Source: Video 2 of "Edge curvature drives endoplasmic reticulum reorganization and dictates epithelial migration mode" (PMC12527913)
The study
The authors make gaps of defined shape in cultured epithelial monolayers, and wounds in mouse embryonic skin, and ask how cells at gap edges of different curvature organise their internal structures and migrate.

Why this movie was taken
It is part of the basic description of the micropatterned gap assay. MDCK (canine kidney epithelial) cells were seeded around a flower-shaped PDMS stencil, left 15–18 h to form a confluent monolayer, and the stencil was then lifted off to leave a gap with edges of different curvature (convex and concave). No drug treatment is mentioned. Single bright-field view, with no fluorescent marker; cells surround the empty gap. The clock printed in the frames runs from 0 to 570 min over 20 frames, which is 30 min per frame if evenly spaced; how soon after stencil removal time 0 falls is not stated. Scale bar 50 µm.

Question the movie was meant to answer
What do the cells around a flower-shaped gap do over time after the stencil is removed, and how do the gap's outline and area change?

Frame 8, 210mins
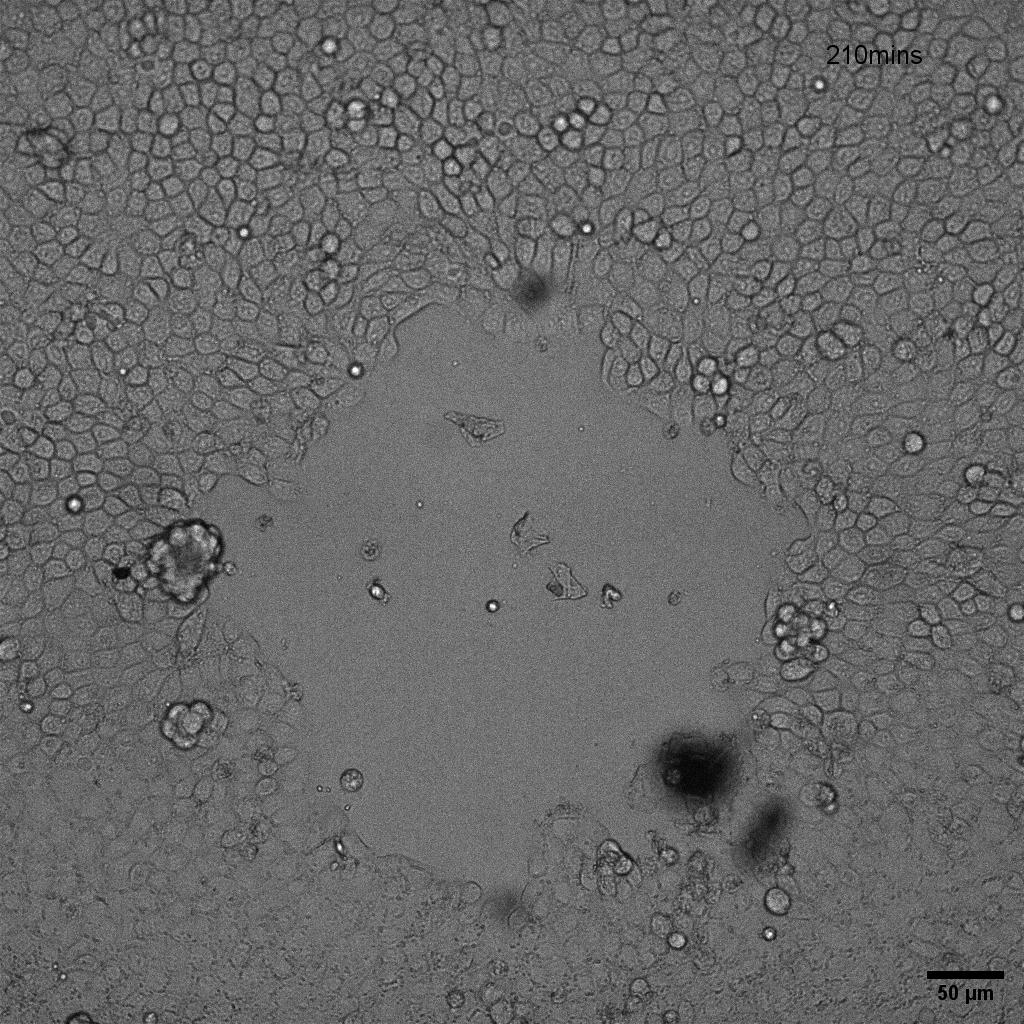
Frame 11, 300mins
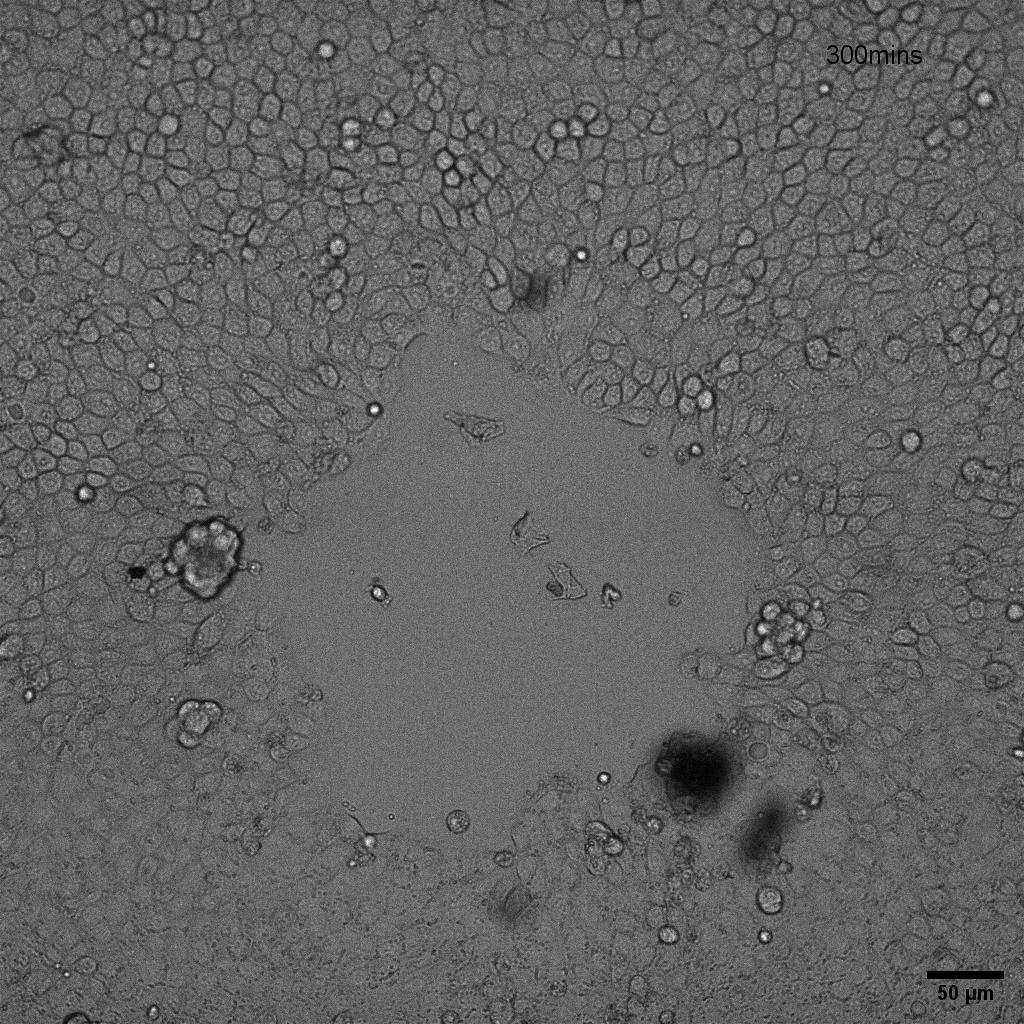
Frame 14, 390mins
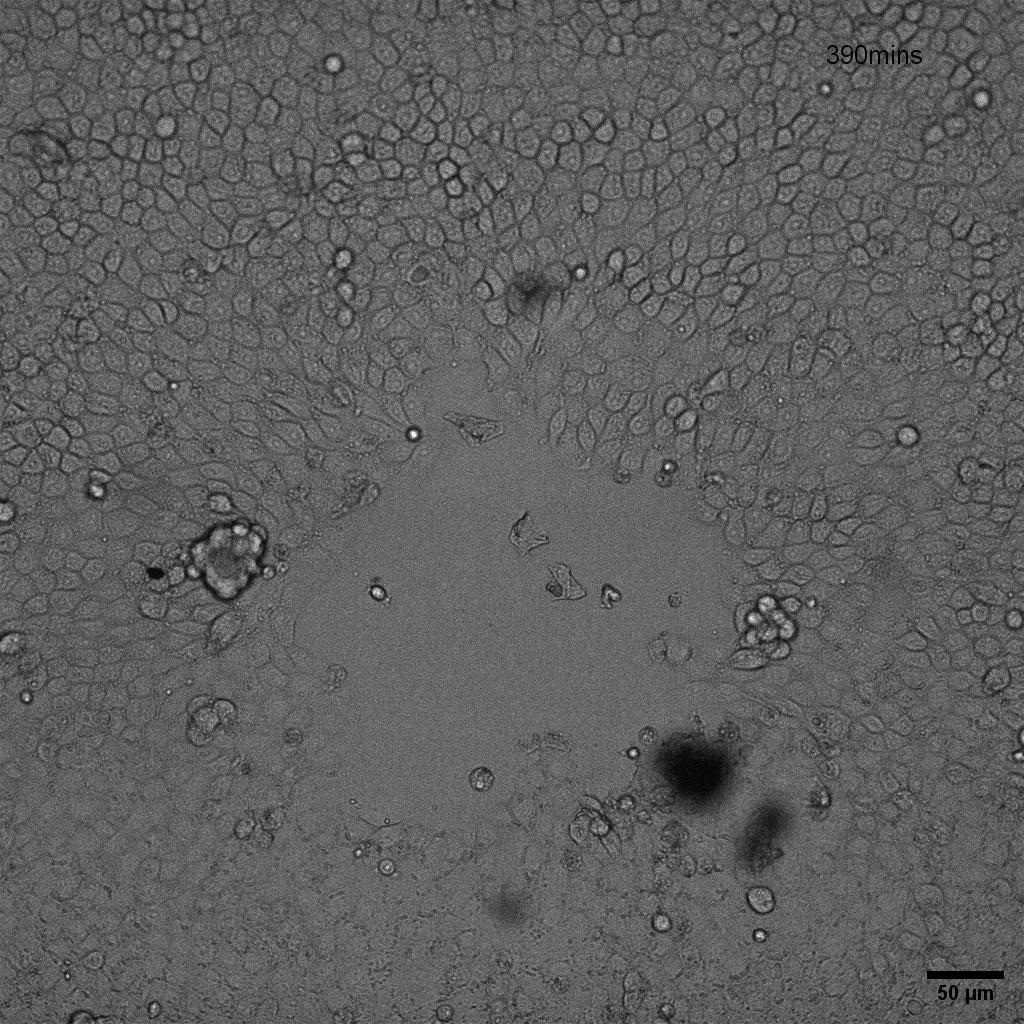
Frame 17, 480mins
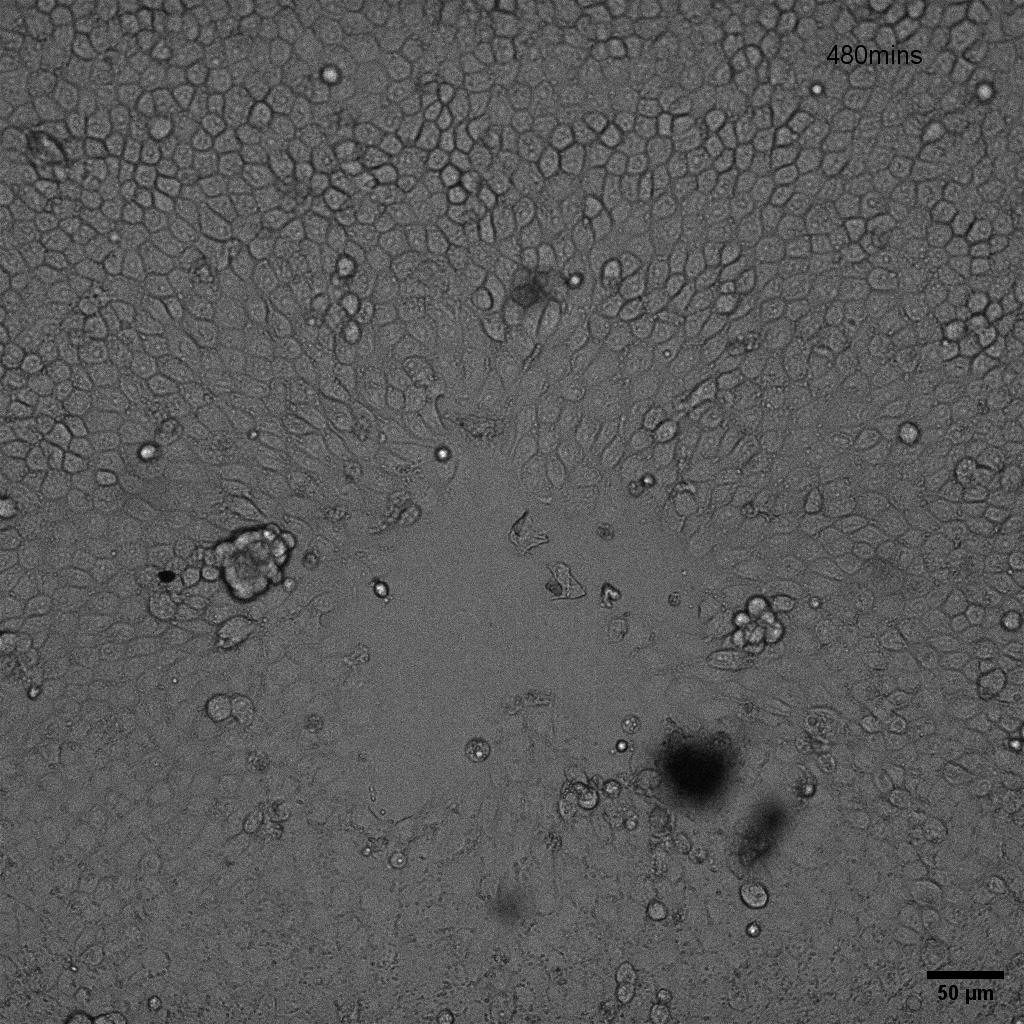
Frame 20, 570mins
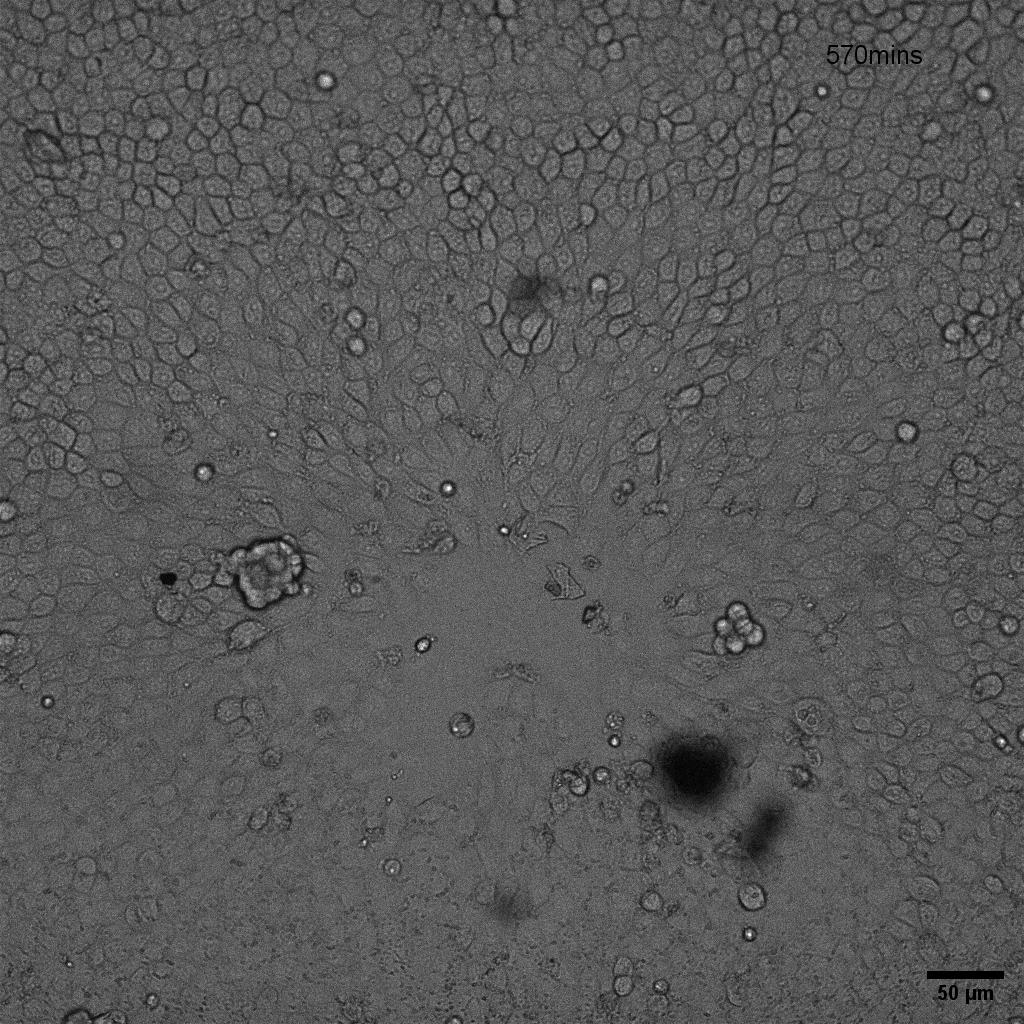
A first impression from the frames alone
The tips outrun the recess floor, so a lobe that had shallowed sharpens again and is filled from its sides. Seen: by 300 min the outline was rounding. By 390 min the mouth of the top recess had narrowed from about 160 to 80 µm while its floor moved only about 23 µm. Spindle cells stood behind both tips, which then closed to about 50 µm at 480 min and nearly or fully met by 570 min. Known: edge tension tends to flatten concave margins, and earlier MDCK gaps had faster recesses (PMC4510701). Inference: here protrusive or finger-like growth at the tips overrode smoothing, so curvature may be actively amplified late in closure. The recess could then be removed by zipping of its flanks rather than by advance of its floor. Alternatives are chance leader cells at both tips, or the inert fragment in this lobe hindering the floor.

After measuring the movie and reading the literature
One gap corner narrows faster than its floor
In one corner of one closing gap in a kidney-cell sheet, the two sides came together faster than the corner's floor moved in; cells advancing everywhere at one speed would give about two thirds of that narrowing, and the cause of the rest is untested because debris lay in the corner's mouth.

The first reader saw the top recess of a flower-shaped MDCK gap narrow from its sides and proposed that protruding tips amplify curvature. First, what speaks against calling this pure geometry: in one notch of one gap, the tips do lead the floor. I moved the measured outline inward at one speed matched to this side of the gap. At 390 min the real mouth is 18-35 µm narrower and the floor 6-27 µm behind the prediction, in 18 of 18 analysis settings. These settings are re-analyses of one event, not replicates.

The basic description holds: from 300 to 390 min the width at a fixed level fell from 158 to 68 µm while the floor moved about 20 µm, without stage drift. By 510-570 min the sides meet or nearly meet. Two details need correcting. The notch is not the original lobe apex, which was filled early beneath a dark floating blob; it lies 45-60 µm to its left from about 120 min. And it did not clearly round before sharpening: one angle measure falls steadily from 120 min, another stays flat until 300 min and then falls.

How much needs explaining beyond converging flanks? Uniform advance from 300 min narrows the mouth to about 98 µm, so it supplies about two thirds of the change, and predicts the vertex angle reasonably (73° against 80° seen). The remaining third lies at the level of a debris fragment in the mouth and vanishes about 30 µm further into the gap, where the real gap is wider than predicted. A bead with converging spindle cells rides the left tip. The floor had not reached the fragment, so it was not blocked by it, but an effect of debris on the flanks cannot be excluded.

The excess did not repeat. In the one other testable movie, a corner sharpened from about 96° to 56°, as uniform speed predicts or slightly less (0 of 1 beyond it). In the flower gap the left corner opened instead; other corners are too noisy to count.

The source paper prints stills of this gap and area curves, but I found no discussion of its late outline. PMC4510701, the nearest paper opened, already describes a crawling-dominant model limit in which edges outrun corners and sharpen the gap, though its experiments found recesses faster.

Seen: narrowing, a lagging floor, side filling. Untested: crawling, edge tension, leader cells, debris influence. Debris-free replicate lobes with labelled actin, compared with the uniform-speed null, would decide.

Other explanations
(a) Active tip or finger growth amplifying curvature, 0.2. For: the 18 of 18 result; flanks 13-17 µm/h against floor 8-11 (a wall-distance measure biased low inside a wedge). Against: 0 of 1 in the other movie; the left corner of this gap opened from about 80-100° to 125°. Lower-left and bottom edges were sometimes sharper than the null (56° against 104°, 73° against 115° at 390 min), which would favour this rival, but outlines there are noisy and low contrast.
(b) Debris or attached particles as the main cause, 0.2. For: the excess narrowing is at y 440-460, the level of the fragment, and disappears at y=500; the bead rides the left tip. Against: the floor was still about 47 µm from the fragment at 300 min and 23 µm at 420 min, so it did not physically block the floor. Effects on the flanks remain open.
(c) Segmentation or unseen lamella, 0.05. Against: narrowing is visible by eye (about 75 µm at y=440). For: thresholds 1.7 and 1.9 disagree on the 390-min floor, and thin lamellae may be missed.
(d) Purse-string rounding: not what this notch shows; compatible with the left corner.

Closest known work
PMC4510701 (opened), nearest. MDCK gaps with convex and concave edges. Same: its Supplementary Movie 11 legend describes a crawling-dominant model limit in which edges advance faster than corners, 'which eventually leads to sharpen the shape of the gap'. Differs: that is a model solution; in its experiments recessed edges were faster and protruding regions halted until neighbours caught up. What is left as new: one late notch in real cells where flanks led the floor, with debris present.
PMC4831833 (opened): MDCK and MCF7 clusters spreading from cross and square stencils; sharp convex vertices slower; leader cells. Not a closing gap.
PMC3053312 (opened): model in which crawling alone closes wounds, with fingering-like borders; no recess followed.
PMC6110746 (abstract only): leader-cell emergence. PMC8126771 (abstract only): asymmetric neuropore closure in mouse.

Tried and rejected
First segmentation cut the notch at the fragment; replaced by debris-masked texture. Angles at 30-90 min discarded (blob halo). Whole-gap null exaggerates the tips' lead because the bottom edge is slow or low contrast; a locally matched null was added and repeated over settings. My first reading, that geometry alone suffices to 390 min, was rejected by a check. Lower-left, bottom and right corners not counted as replicates (noisy). Video 1 segmentation redone after losing its right corner; frames 11-13 unreliable.

